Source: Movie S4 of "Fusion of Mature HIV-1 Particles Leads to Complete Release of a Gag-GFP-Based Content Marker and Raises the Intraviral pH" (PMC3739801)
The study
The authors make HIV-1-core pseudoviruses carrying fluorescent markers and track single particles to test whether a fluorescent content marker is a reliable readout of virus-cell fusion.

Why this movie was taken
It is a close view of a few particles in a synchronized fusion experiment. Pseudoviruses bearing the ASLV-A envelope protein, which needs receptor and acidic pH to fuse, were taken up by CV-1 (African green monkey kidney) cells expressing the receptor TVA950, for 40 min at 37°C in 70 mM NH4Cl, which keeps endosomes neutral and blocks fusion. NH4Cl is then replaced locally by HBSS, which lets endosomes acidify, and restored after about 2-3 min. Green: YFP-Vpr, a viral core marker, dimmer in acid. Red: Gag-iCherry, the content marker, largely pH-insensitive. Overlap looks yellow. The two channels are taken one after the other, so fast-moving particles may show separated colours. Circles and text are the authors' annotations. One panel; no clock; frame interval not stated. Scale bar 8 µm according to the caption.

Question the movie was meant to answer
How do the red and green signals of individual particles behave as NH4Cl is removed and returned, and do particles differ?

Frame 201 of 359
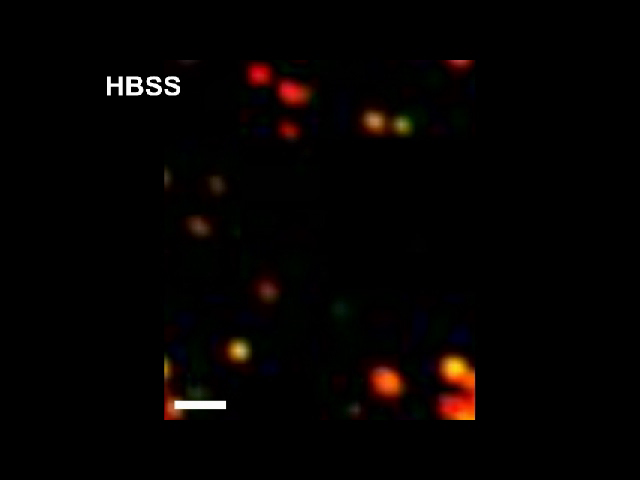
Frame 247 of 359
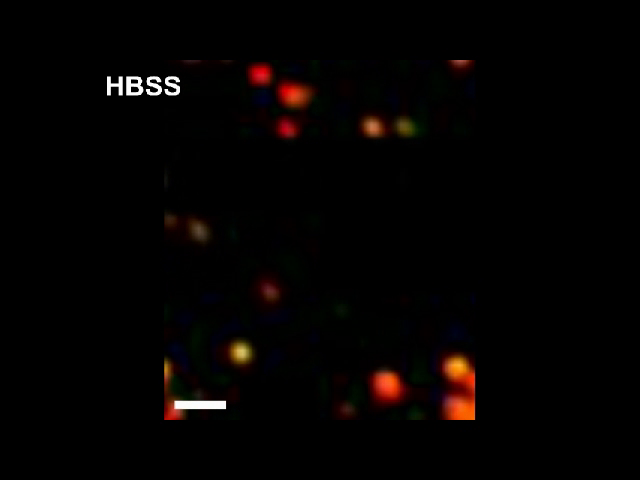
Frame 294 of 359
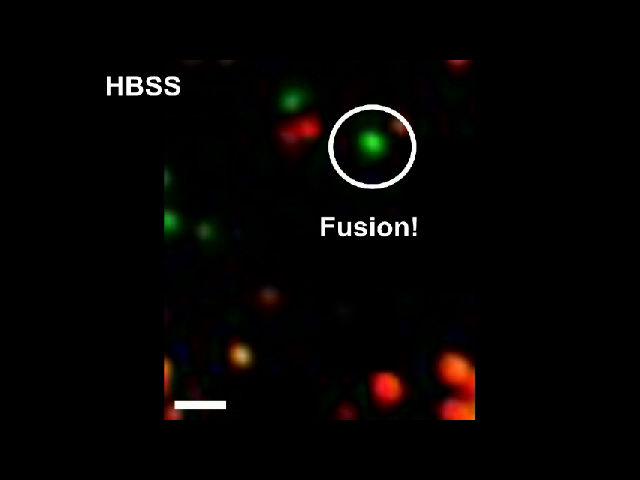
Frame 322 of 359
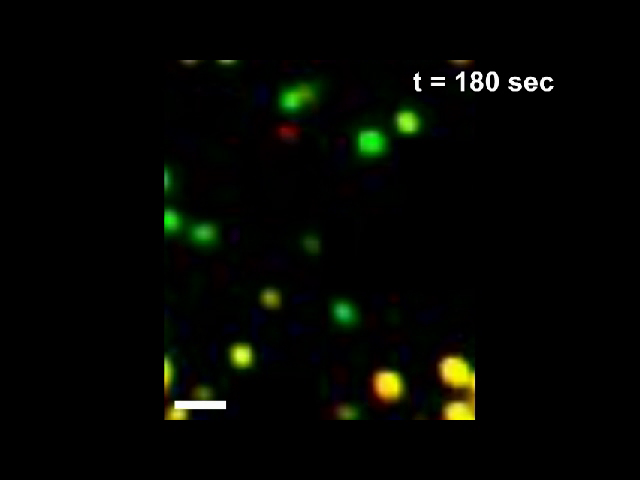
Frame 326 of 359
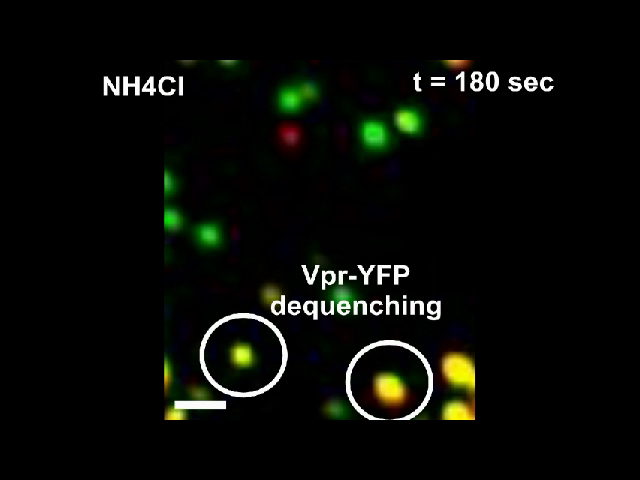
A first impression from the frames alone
YFP-Vpr recovers before Gag-iCherry leaves, so proton equilibration and protein release are two separate steps. Seen: at frame 263 this virus is acid-shifted. At frame 274 YFP-Vpr has risen while most iCherry is still there, and by frame 284 iCherry is nearly gone and Vpr is brighter still. The frame-by-frame notes put about three captures (about 7 s) between the two steps. The neighbour stays dim throughout, so medium neutralization does not explain it. Inference: a narrow pore joined the core to near-neutral cytosol, then widened enough for protein. If so, content loss dates pore widening rather than pore opening.

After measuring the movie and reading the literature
Virus core loses acidity seconds before protein escapes
In one virus fusing with a cell, the acid-sensitive core signal brightened about three captures (roughly 6 seconds) before a red protein was lost, a kind of delay that the source paper already reports for another particle and explains by a slowly widening pore.

What could not be tested comes first. Pore size and cause cannot be tested from this movie, and the lag could be measured in one release event only. S3, the best place to count more, gave no usable red losses among 13 detected green steps.

When an acid-triggered virus fuses from inside an endosome, its acidified core returns to cytosolic pH, so YFP-Vpr brightens, and free iCherry escapes. A narrow first pore should pass protons before protein. In the annotated S4 particle this order is seen. YFP makes 37-41% of its final rise in the capture at 272, while red is not significantly changed (z -0.5 to -1.4). Three captures later, at 283, about 6 s on, most of the red is lost and YFP takes its second step. Four aperture sizes agree on this order. They disagree on whether red holds or declines between the two, so a partial early release stays possible. The neighbour remains acid-dim until NH4Cl returns at 322, which excludes bulk neutralization, and red survives the frame-277 refresh, which argues against a codec effect.

Other particles do not establish generality. S2 shows no YFP lead. The left-edge S4 particle shows no obvious red-retaining stage. S5 has a YFP step without iCherry loss, so the two signals can be uncoupled, but no release follows. In S3 the particle at the position of the authors' arrow turns yellow with red kept and never clearly releases all of it in the movie.

The most likely cause is a small pore that equilibrates protons and then enlarges. The halt of YFP at about half of its rise also fits a brief closure and reopening, the authors' reading of Fig. 7B. One display movie does not separate them.

The finding is not new. The Fig. 6B legend reports delayed iCherry release relative to YFP dequenching, 'apparently due to slow dilation of a nascent fusion pore'. Fig. 6D plots this same virus with YFP leading by one to two points, though the text calls the changes coincident. Fig. 8 and Fig. S5 show YFP-only events. The nearest outside paper, PMC9410554, uses this pair of signals to separate small-pore formation from enlargement, measures the lags, and shows hLAMP1 shortening them in forced fusion. PMC3024281 reported long-lived small EnvA pores earlier.

What is left is small: in the movie, one event presented as coincident has a lag of three captures. Against waiting times of minutes (Fig. 8C) that does not weaken content loss as a marker of fusion.

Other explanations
(1) Pore opening, transient closure, then reopening (authors' Fig. 7B reading): about 25%. For: YFP stops at 37-52% of its final rise for three captures and resumes as red is lost, which a pore that stayed open to protons does not easily explain. Against: published closures last 10-20 s and the first opening there already lost iCherry. (2) One small pore with slow leakage and no widening: about 6%. For: gradual red fall in wide apertures. Against: abrupt loss at 283 in tight ones. (3) Two viruses in one spot fusing in turn: about 5%. Two YFP steps would fit; no second object separates; not excluded. (4) Codec, channel order or tracking: about 4%. Against: red survives the frame-277 refresh, the lag is longer than one capture, the order holds in four apertures, and Fig. 6D shows the same order. (5) Medium neutralization: excluded by the acid-dim neighbour until frame 322.

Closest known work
PMC3739801 (source, opened): same assay, same ordering and same explanation for another particle; the present particle's lead is plotted but called coincident. PMC9410554 (opened): nearest outside paper. Lassa pseudoviruses with YFP-Vpr and mCherry; YFP dequenching is small-pore formation, delayed mCherry loss is enlargement to about 4 nm, lags of seconds to minutes are counted, and hLAMP1 shortens them in forced fusion at the cell surface. It differs in glycoprotein and in a 6 s resolution. PMC3024281 (opened): EnvA pores that stay small for minutes and flicker, inferred from content decay. PMC4749635 and PMC4065388: found in search, not opened. Left as new: only that this showcase event has a three-capture lag in the movie.

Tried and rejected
Automatic lag measurement in S3 failed: 13 green-step detections, none with more than 40% red loss, because red under bright green particles stays at a level set by crosstalk or display. It found no positive case, so its silence is not evidence, and I withdraw my earlier statement that three of four S3 fusers were near-simultaneous. S3 hand-tracked: the authors' delayed particle goes up in green from 141 to 274 between 247 and 261 while red stays 319 to 324, then falls only to about 250-285 by the end, so full release is not shown there. S2, against the claim: red 109 to 73 at frames 143-145, green 65 to 112 at 151-154. S4 controls: tracking drifted to other objects or empty ground, not used. Left-edge S4 particle: tracking failed; by eye it loses red and turns greenish from the 265 capture with no clear red-retaining stage, against generality. I also withdraw the statement that red clearly falls throughout the YFP plateau: it depends on aperture.

